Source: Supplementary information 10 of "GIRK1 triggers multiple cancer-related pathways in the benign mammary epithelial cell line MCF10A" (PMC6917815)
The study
The authors stably overexpress GIRK1 in benign MCF10A and malignant MCF7 human mammary epithelial cells. They compare these with wild-type and eGFP-only control cells in gene expression, resting potential, motility, wound healing, adhesion and proliferation.

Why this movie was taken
It is a representative example of one group in the motility assay. The file's caption does not name the group. The loose, elongated cells suggest MCF10A rather than MCF7, but this is unsure, and whether they are wild-type, eGFP or GIRK1 cells is unknown. It is a single transmitted-light view (it looks like phase contrast) of living cells in a dish, with no fluorescence shown. The coloured dots and lines appear to be tracks of individual selected cells; the paper does not explain the colours. The assay recorded 3 images per hour over 3 days; the span of this clip is not stated. No clock or scale bar is visible.

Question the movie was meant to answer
How do individual cells of this line move, how far and how fast, while free or in contact with neighbours?

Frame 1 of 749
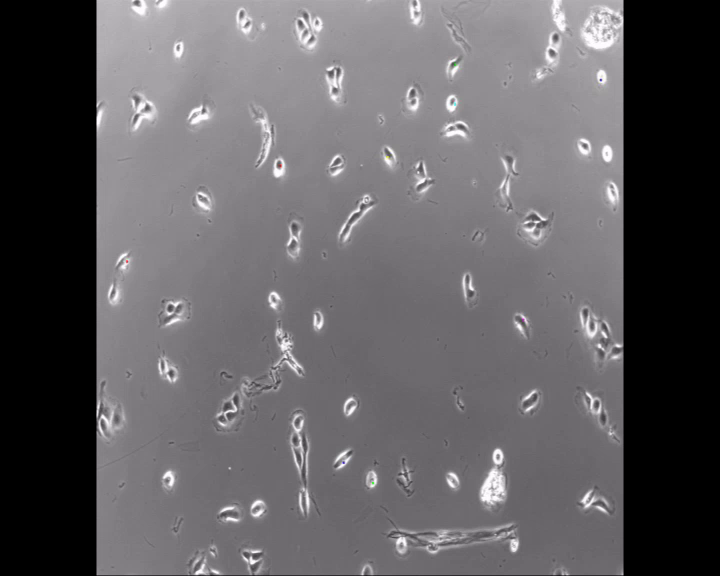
These are human mammary epithelial cells seeded sparsely in a dish, so most have open substrate around them and can migrate individually. The loose, elongated shapes fit MCF10A better than MCF7, though neither the line nor its GIRK1 status is known. In epithelial cells generally, actin polymerisation pushes out a flat lamellipodium, integrin adhesions grip the substrate, and myosin II contraction pulls the rear forward, while cadherins join cells that touch. GIRK1 is a subunit of inwardly rectifying potassium channels; changing its level could shift resting potential and, through calcium, volume or adhesion, alter migration. The assay asks how far and how fast cells travel, free or in contact.

At the start, the population is mixed. Some single cells are compact and phase-bright, so they are thick and little spread; they may be weakly attached, or a few may be preparing to divide, which one frame cannot settle. Others are elongated or have a thin skirt of lamella. Pairs and islands of roughly three to five cells already exist, such as the tight group in the close-up with a broad shared lamella, probably sister cells or cells that met after seeding. Most marked cells are singles, and no tracks have accumulated, so speed and direction cannot yet be read.

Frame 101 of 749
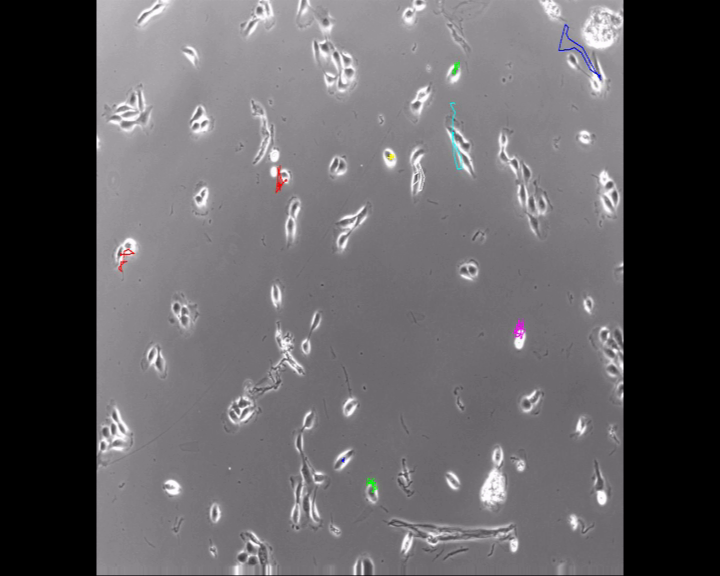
The cells are now migrating, dividing and repeatedly remaking their contacts, but motility differs greatly between individuals. One marked cell travels far to the debris near the corner, then doubles back almost to its start, where it lies beside another cell. A second runs fairly straight to a neighbouring pair, rounds up bright for a moment beside it, then partly reverses as part of the elongated group, so contact turned it back rather than stopping it. Most other marked cells only jitter around one spot, and one elongated cell hardly moves, so polarity alone does not predict travel. The stalled cells probably protrude without a stable front, or adhere too firmly to release their rear.

Staying put can also hide steady motion. One interlocked, unmarked pair lying between two marked cells turns through tens of degrees between successive images, mostly in one sense, while barely leaving its spot; epithelial pairs held on small adhesive patches rotate in the same yin-yang form (PMC4824460).

In the close-up, a single cell rounds up bright and divides, and its daughters move apart while still joined by a thin strand. A nearby pair separates on a similar tether, then appears to come together again, suggesting adhesive but reversible contacts. Several islands now hold more cells, probably through both division and joining.

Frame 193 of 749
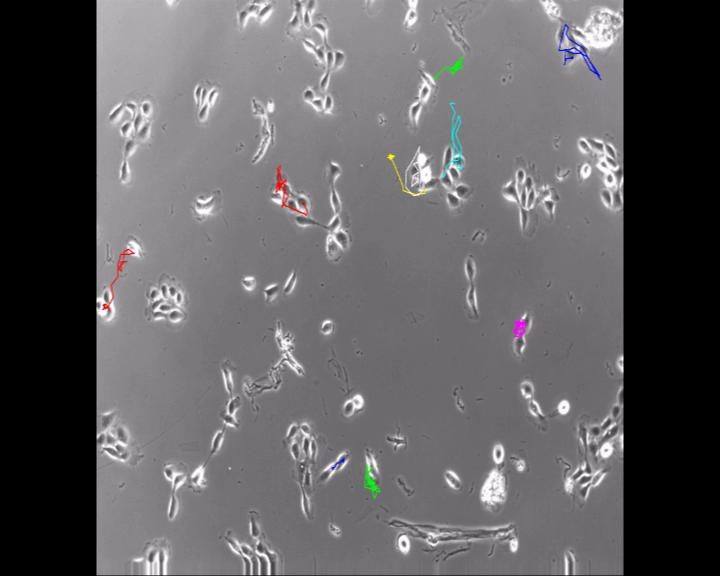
Stalling now looks like a reversible state, and division sits close to it. One marked cell that had only jittered rounds up bright and becomes two cells side by side; these then stretch toward the neighbouring cluster, and its track crosses open substrate to that cluster and continues along it toward the next group. A second confined cell also rounds and gives a pair, but its apparent daughters stay and change places around each other, so its track remains a knot. Mitosis may therefore reset polarity and adhesion, though it does not by itself start a run. Another jittering cell leaves its spot late and reaches a nearby chain without a clear trigger, and one travels to cells at the field's edge. The back-and-forth migrant reverses again and ends within a group.

Proliferation also builds the islands. The nearly immobile elongated cell shortens, rounds and becomes two-lobed, and then its apparent daughters extend along one axis. Rounded, phase-bright cells appear in the island at the close-up's upper left before it reaches about nine cells, consistent with mitosis.

Contacts remain fluid: the compact island beside the debris repeatedly stretches and regroups, then unravels into a chain joined by thin processes to cells below. Cadherin junctions probably hold while neighbours pull apart.

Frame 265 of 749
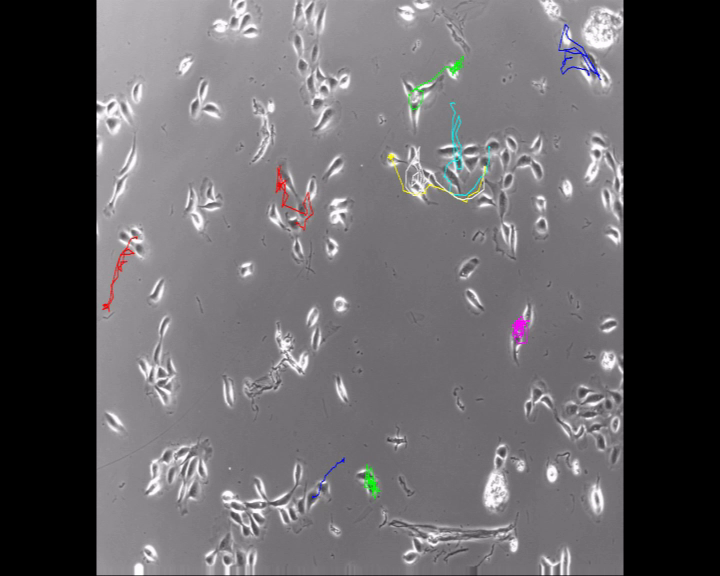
Islands are now exchanging cells and merging, so contact is redirecting migration more than stopping it. Three marked tracks follow nearly the same curved path around the lower side of their cluster while it spreads and links with the neighbouring group. Two of them soon lie within a cell's width of each other, so they may follow one cell or a touching pair; sharing a route is therefore only modest evidence for coordinated streaming, or for guidance by tracks that earlier cells laid. Above this cluster, the marked cell that had reached a chain now circles with its neighbours, as a group of about three turns like a pinwheel around a common centre. The cell that had reached the field's edge runs back almost to its start, so its directed run was long but reversible.

In the close-up, the tethered chain breaks: its upper cells gather beside the debris, while the lower ones join a group that a file of cells from the left then enters, making a much larger island. The compact nine-cell island loosens into elongated cells led outward by one. One apparent daughter of the formerly immobile cell contacts the adjacent island, which compacts, then spreads into a chain. Rounded bright cells suggest continuing division, but island growth here owes much to merging.

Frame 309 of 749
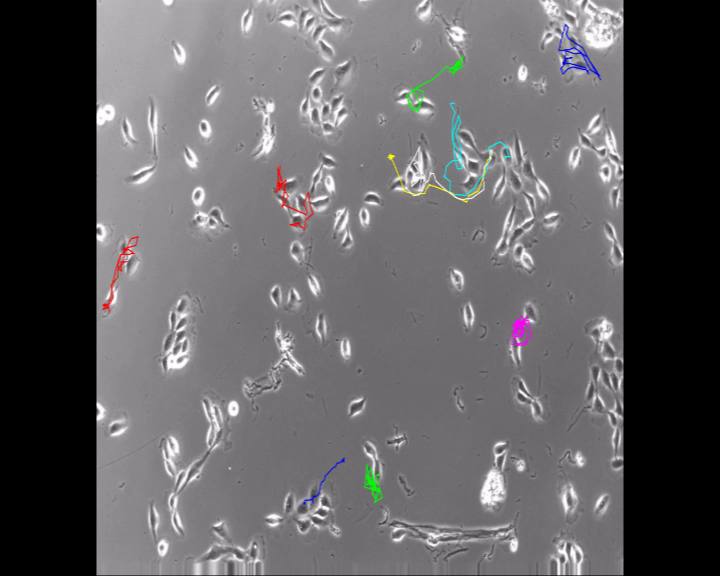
Island merging is proving as reversible as single-cell migration: several islands now lengthen, thin and split. In the close-up, the broad lower-left sheet narrows over the interval, then becomes an upper group linked by one drawn-out cell to cells trailing below. Opposing traction from cells at both ends is probably stretching contacts that have not yet let go. The neighbouring island breaks after a long bridging cell thins, leaving its marked cell in a compact remnant where it advances only slightly. By contrast, the upper island first forms a narrow column, then contracts into a tight packet, so cohesion can still overcome spreading.

One of the marked cells that shared the curved route continues into the adjacent group, which loosens into files. The marked cell near the left edge turns back, and others stay confined beside neighbours, so contact alone does not predict speed. Bright round cells beside the lower-left sheet could be mitotic or loosely attached.

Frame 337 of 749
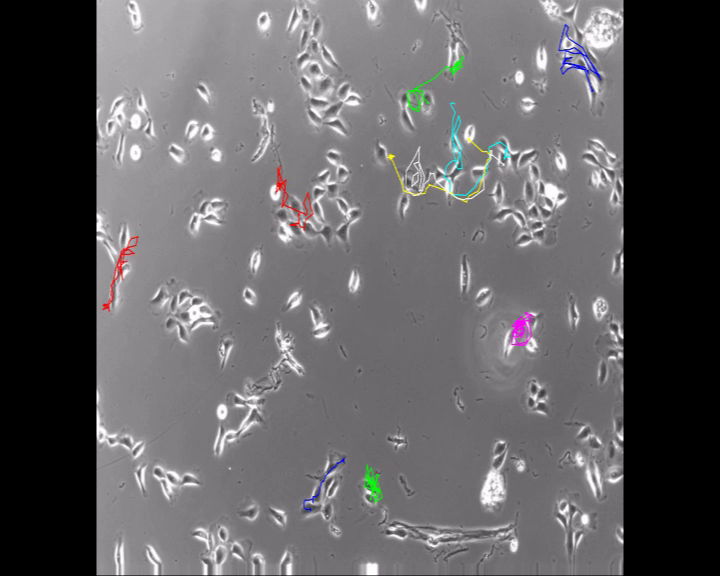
Islands are loosening, breaking and being refilled at once, with division now feeding one directly. In the close-up, a cell beside a group of three rounds up bright and is replaced by two elongated cells, very likely its daughters. They join the trio in a chain, which then shortens into a cluster of about five. Junctions apparently form soon after division, and contractility probably draws the chain together.

The tight packet below does the opposite: its cells slide apart into a broad sheet with pointed cells facing outward, so its compaction was temporary. Lamellipodial traction at the rim probably outweighed cohesion. The drawn-out bridge near the lower left finally parts, and the upper cells gather beside the debris.

The marked cell in the central-left island advances little while neighbours join and spread into a ring around open substrate. One of the cells that shared the curved route turns away and appears bright and rounded, perhaps partly detached or entering mitosis.

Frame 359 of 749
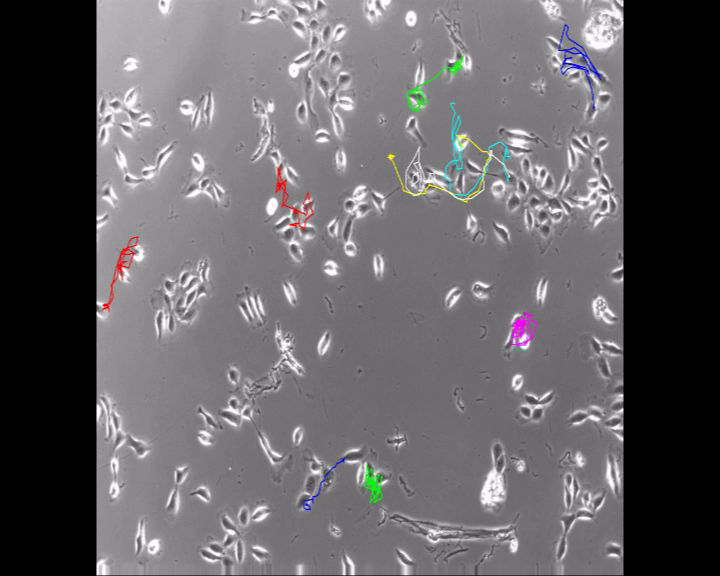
Contacts are now organising cells in opposite ways: one island tears open while a smaller group becomes ordered. In the close-up, the ring around open substrate splits early into the marked cell's group and a separate column. The marked cell hardly advances, while the column later regroups and reaches the next cluster through a thin process. Traction in diverging directions probably broke the ring's weakest junctions.

Below it, a bright rounded cell beside two elongated ones gives way to four slender cells lying side by side, consistent with a division and daughters joining at once. Their ruffled edges lie at the same end, suggesting a shared polarity, though travel is not yet evident. The sheet to their left also lengthens as its cells align.

The bright marked cell on the curved route first elongates, then looks two-lobed, and ends compact and bright again, so neither mitosis nor loose spreading is excluded. Below the middle debris, a cell with a broad lamella stretches away on a thin tether.

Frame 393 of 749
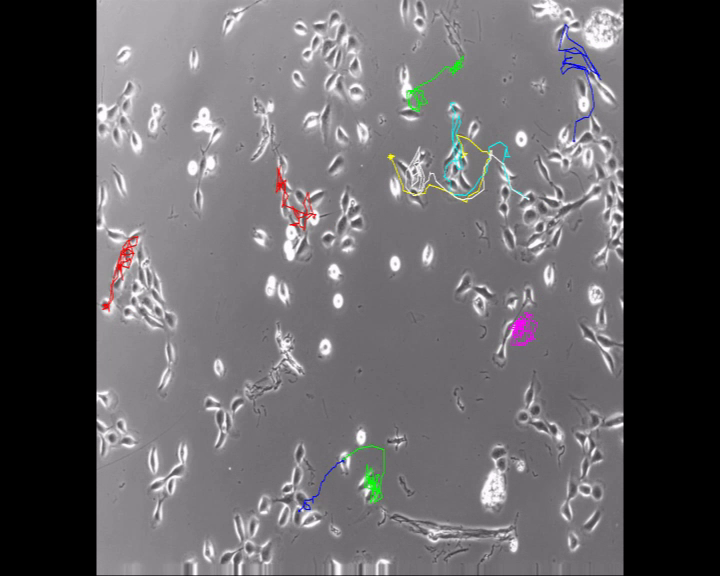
One long-confined cell has switched to a directed run, again showing stalling to be a reversible state: the marked cell above the lower debris leaves its jittered patch, arcs around and reaches the place where its marked neighbour's run began. Marked cells on the curved route and near the upper-right debris advance into the large right-hand network; the two tracks on that route now coincide and may follow one cell. The marked cell in the turning pair stays confined.

Contacts remain temporary. In the close-up, the separated column rejoins the marked cell's group midway, then parts again just as that cell rounds up bright with a thin strand still pointing to the column. Its rounding, perhaps for mitosis, may have broken the new contact, as may opposing traction. The four aligned cells also disperse early, so their apparent shared polarity did not become collective travel. At the left edge, the lengthened sheet spreads to the marked cell there.

More cells end bright and rounded, both singly and around the chain at the close-up's upper left. The other marked cell from the curved route is bright and compact, then is replaced by two mirror-image bodies, consistent with division; for most single bright cells, weakened adhesion is equally possible.

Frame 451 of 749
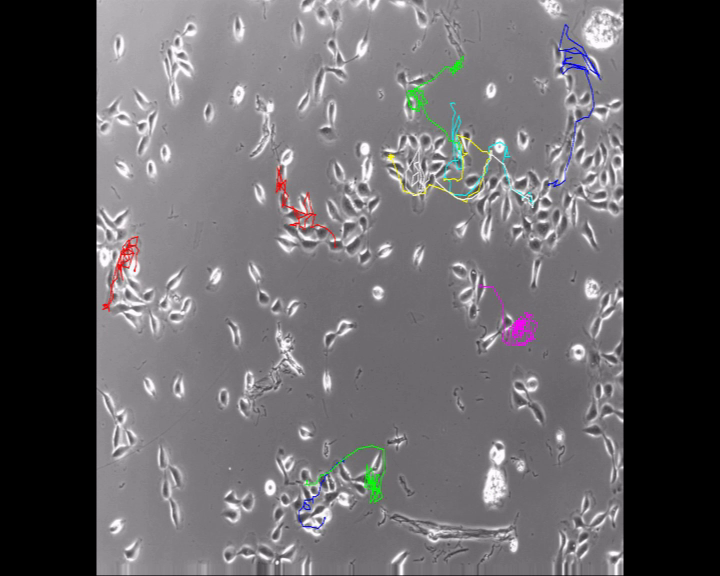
Islands are now coalescing faster than they break, and long-confined marked cells are running into them. In the close-up, the separated column rejoins the marked cell's group and, unlike before, stays joined. That cell then leaves its patch along the merged island's lower rim. The cluster on the curved route fills to a broad patch of closely packed cells, and the right-hand network consolidates as the marked cell from the upper debris enters it and slows.

The marked cell above this central cluster stops circling and runs straight into it. Late on, the marked cell from the turning pair also breaks away, leaving two companions behind as it crosses to a neighbouring group. Both had been moving around cohesive neighbours rather than resting, so release from a rotating group may be what starts such runs, though the trigger is not visible. Ending at groups could reflect capture by cadherin contacts rather than attraction, since targets are now plentiful.

Near the lower debris, the marked cell there follows part of its neighbour's earlier route into the same cluster. Several bright cells beside the merging island give way to flatter ones, consistent with division or respreading.

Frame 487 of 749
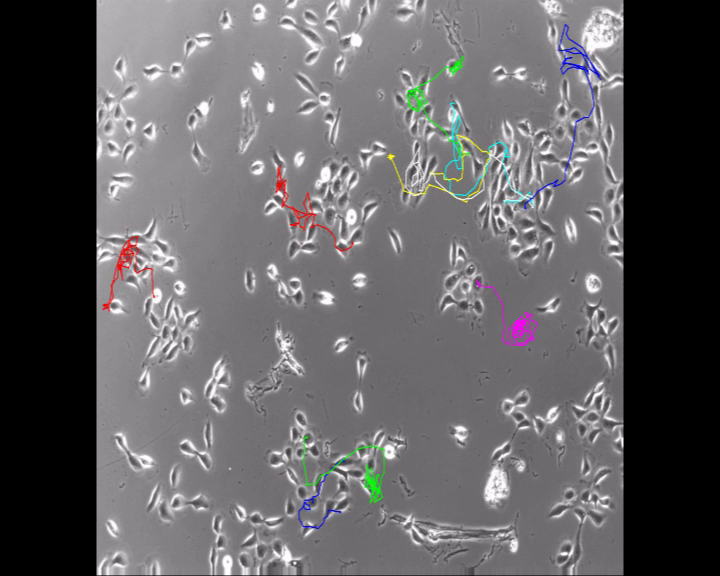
Crowding is not locking these cells in place: islands that had filled are streaming and opening again. In the close-up, the left-edge island first rings open substrate, then pours downward as a long file and finally parts into an upper remnant and a compact lower group. Its marked cell, long confined near the edge, turns and travels the same way late on, ending in the gap between the two, so it probably moved with the stream. Front cells pulling on followers through cadherin contacts could drive this, as in other epithelia.

The packed cluster on the curved route thins into elongated cells, while neighbours in the right-hand network align side by side. The merged central-left island also loosens, so its lasting union was only temporary, and its marked cell moves just a little along the rim. By contrast, the group that captured the long-circling cell becomes fuller and that cell stalls there. The marked cell from the lower debris runs upward along its loosening cluster.

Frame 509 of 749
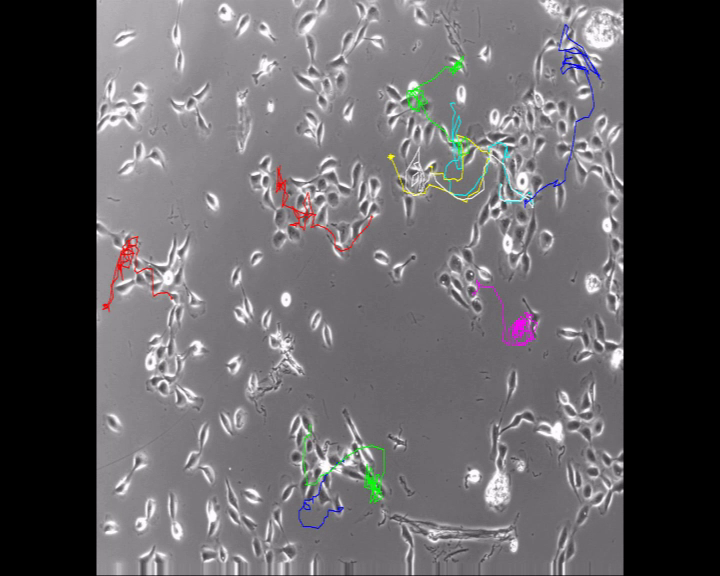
Cohesion briefly wins in one island while others keep opening. In the close-up, the cells by the lower debris first stretch into strands across their gap, then late in the interval draw in around a very bright centre with elongated cells radiating from it. Such thickening suggests myosin-driven contraction pulling attached cells into a heap, though a rounding or dying cell there could also look bright. The marked cell at this island's upper end barely moves.

The left-edge stream shows that its split was not lasting: a thin file of cells again bridges the upper remnant and lower group, and the marked cell moves along the remnant toward that bridge. The lower group meanwhile loosens around open substrate. A transient chain beside the middle debris forms and falls apart again.

In the central-left island, cells first elongate side by side, then spread into an arc around open substrate. Its marked cell runs up along the right arm, so here reshaping carries a cell with its neighbours.

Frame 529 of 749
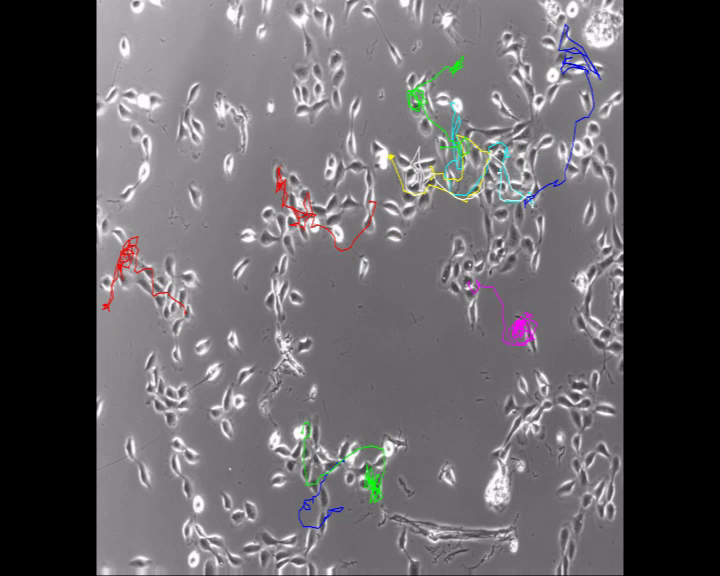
The left-edge stream has now failed at its bridge while the lower group pulls itself together. In the close-up, the linking file stretches to a thin process and then gives way: its upper cells stay by the remnant, where the marked cell barely advances, while the loose ring below closes into a tight packet. Contraction within each group probably overloaded the few junctions between them. One cell still leaves the packet on a long, taut tether, so its rear attachment is slow to release.

The heap by the lower debris soon relaxes into distinct, flatter cells, showing its thickening to be temporary. Late on, a bright rounded cell appears at its upper end, where the marked cell loops back. It may be that cell entering mitosis, but no division is visible.

Nearby, a bright round cell becomes two-lobed, consistent with division. Scattered cells above the middle debris later align into a file reaching it, while the central-left island's right arm narrows and its marked cell scarcely moves.

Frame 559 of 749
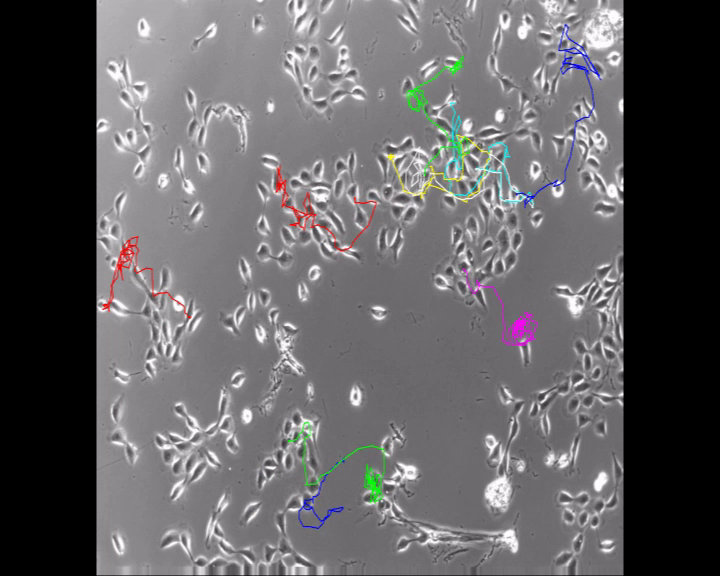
Packing is again giving way to spreading, and the relaxed cells build new links. In the close-up, the tight packet at left opens early into a loose star, then its outer cells meet neighbours and a long upper file, forming a branching network. Outward lamellipodial traction probably overcame the contraction that had closed it, while fresh cadherin contacts caught the arriving cells.

The island by the lower debris instead divides: cells bridging its gap withdraw to the two sides early, and the gap stays open. The bright rounded cell at its upper end gives way to elongated cells, but no daughter pair can be identified, so mitosis remains unproven. The marked cell there turns sideways late. The file at the middle debris disperses.

Two marked cells move into the curved-route cluster, one back from the right-hand network, while the left-edge marked cell barely advances. Two isolated cells in the central open area also travel little from mid-interval on, so freedom from contact does not guarantee speed.

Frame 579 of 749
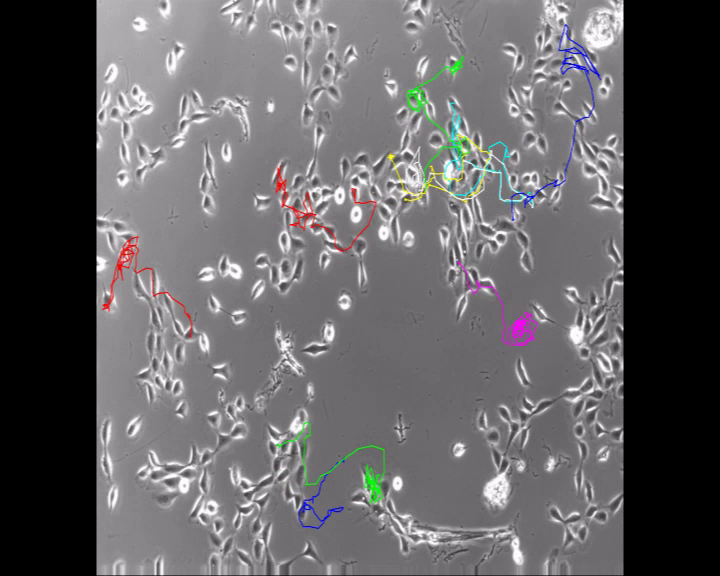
The branching network at left is being drawn into a diagonal chain and then breaking again at its far end. In the close-up, its cells line up early and reach a small group beside the island at the lower debris. By the end that group has thinned to a few linked cells, while the chain's base packs into side-by-side cells and the island itself lengthens into files. Tension along the chain probably aligns cells as it strains their junctions; the marked cell there moves only slightly outward.

The two isolated cells in the open area also make brief contact. One shortens and brightens, then they form a two-lobed figure, and two separate cells follow. Because two cells are present before and after, meeting and parting is likelier than division.

The packed cells below the curved-route cluster open into files, and the marked cell from the right-hand network turns toward them. Several bright rounded cells now lie around the central-left island, either mitotic or loosely attached, while its marked cell advances little.

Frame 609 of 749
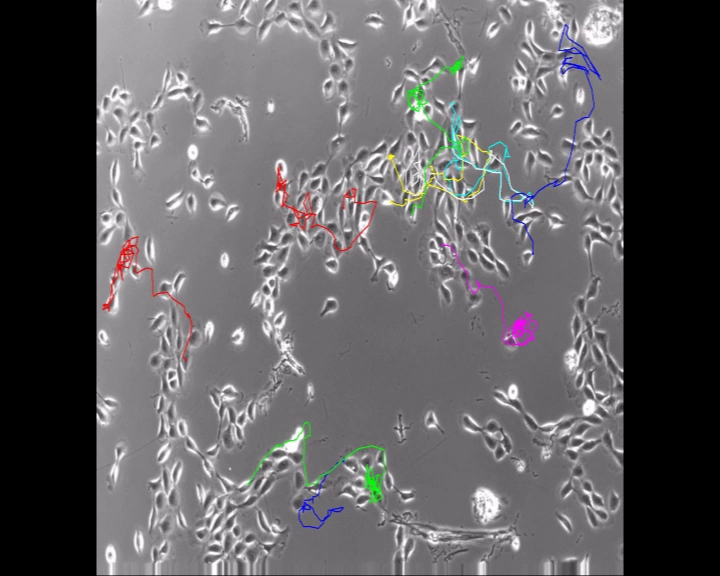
The central-left island is now filling and merging, as recruited and newly spread cells outpace those leaving. In the close-up, the bright rounded cells around its right arm give way early to elongated cells, consistent with division or respreading, though daughters cannot be paired. These close the open substrate inside the arc, and by mid-interval a thin process reaches the curved-route cluster, whose edge then becomes nearly continuous with the island. Two marked cells from that cluster move into the seam, while the island's own marked cell shifts only slightly, so packing probably limits it.

The small group below joins the island's corner, then extends as a file to the middle debris, perhaps by cells pulling on one another through cadherin contacts. Similarly, the left-edge cells lengthen into a file with their marked cell advancing along it, and the one at the lower debris runs down a new chain. The marked cell from the right-hand network bypasses the nearby files and ends in open substrate, so attraction to neighbours does not explain every run.

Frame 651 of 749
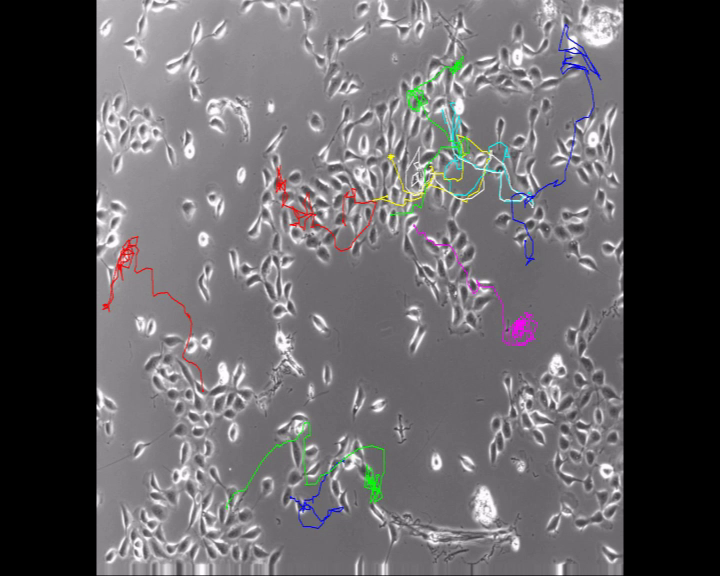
Files are now collapsing into broad patches, as their cells draw together rather than stretching to breaking. Beside the left edge, the long file empties from the top and packs into a wide group that meets the cells by the middle debris; its marked cell runs into that group only late. At the lower right, a branching chain and the edge column likewise gather into one dense patch. Contractility and new cadherin contacts probably favour this as cell density rises.

In the close-up, the file to the middle debris shortens early, holds on by one thin process, then lets go. Its cells retreat into a knot under the island and later reach down again. Nearby, a departing pair stretches a long tether and parts.

The central seam holds: two marked cells move further into it and a third climbs toward it, while another runs upward through the packed cluster, so crowding does not stop everyone. The marked cell in open substrate turns back.

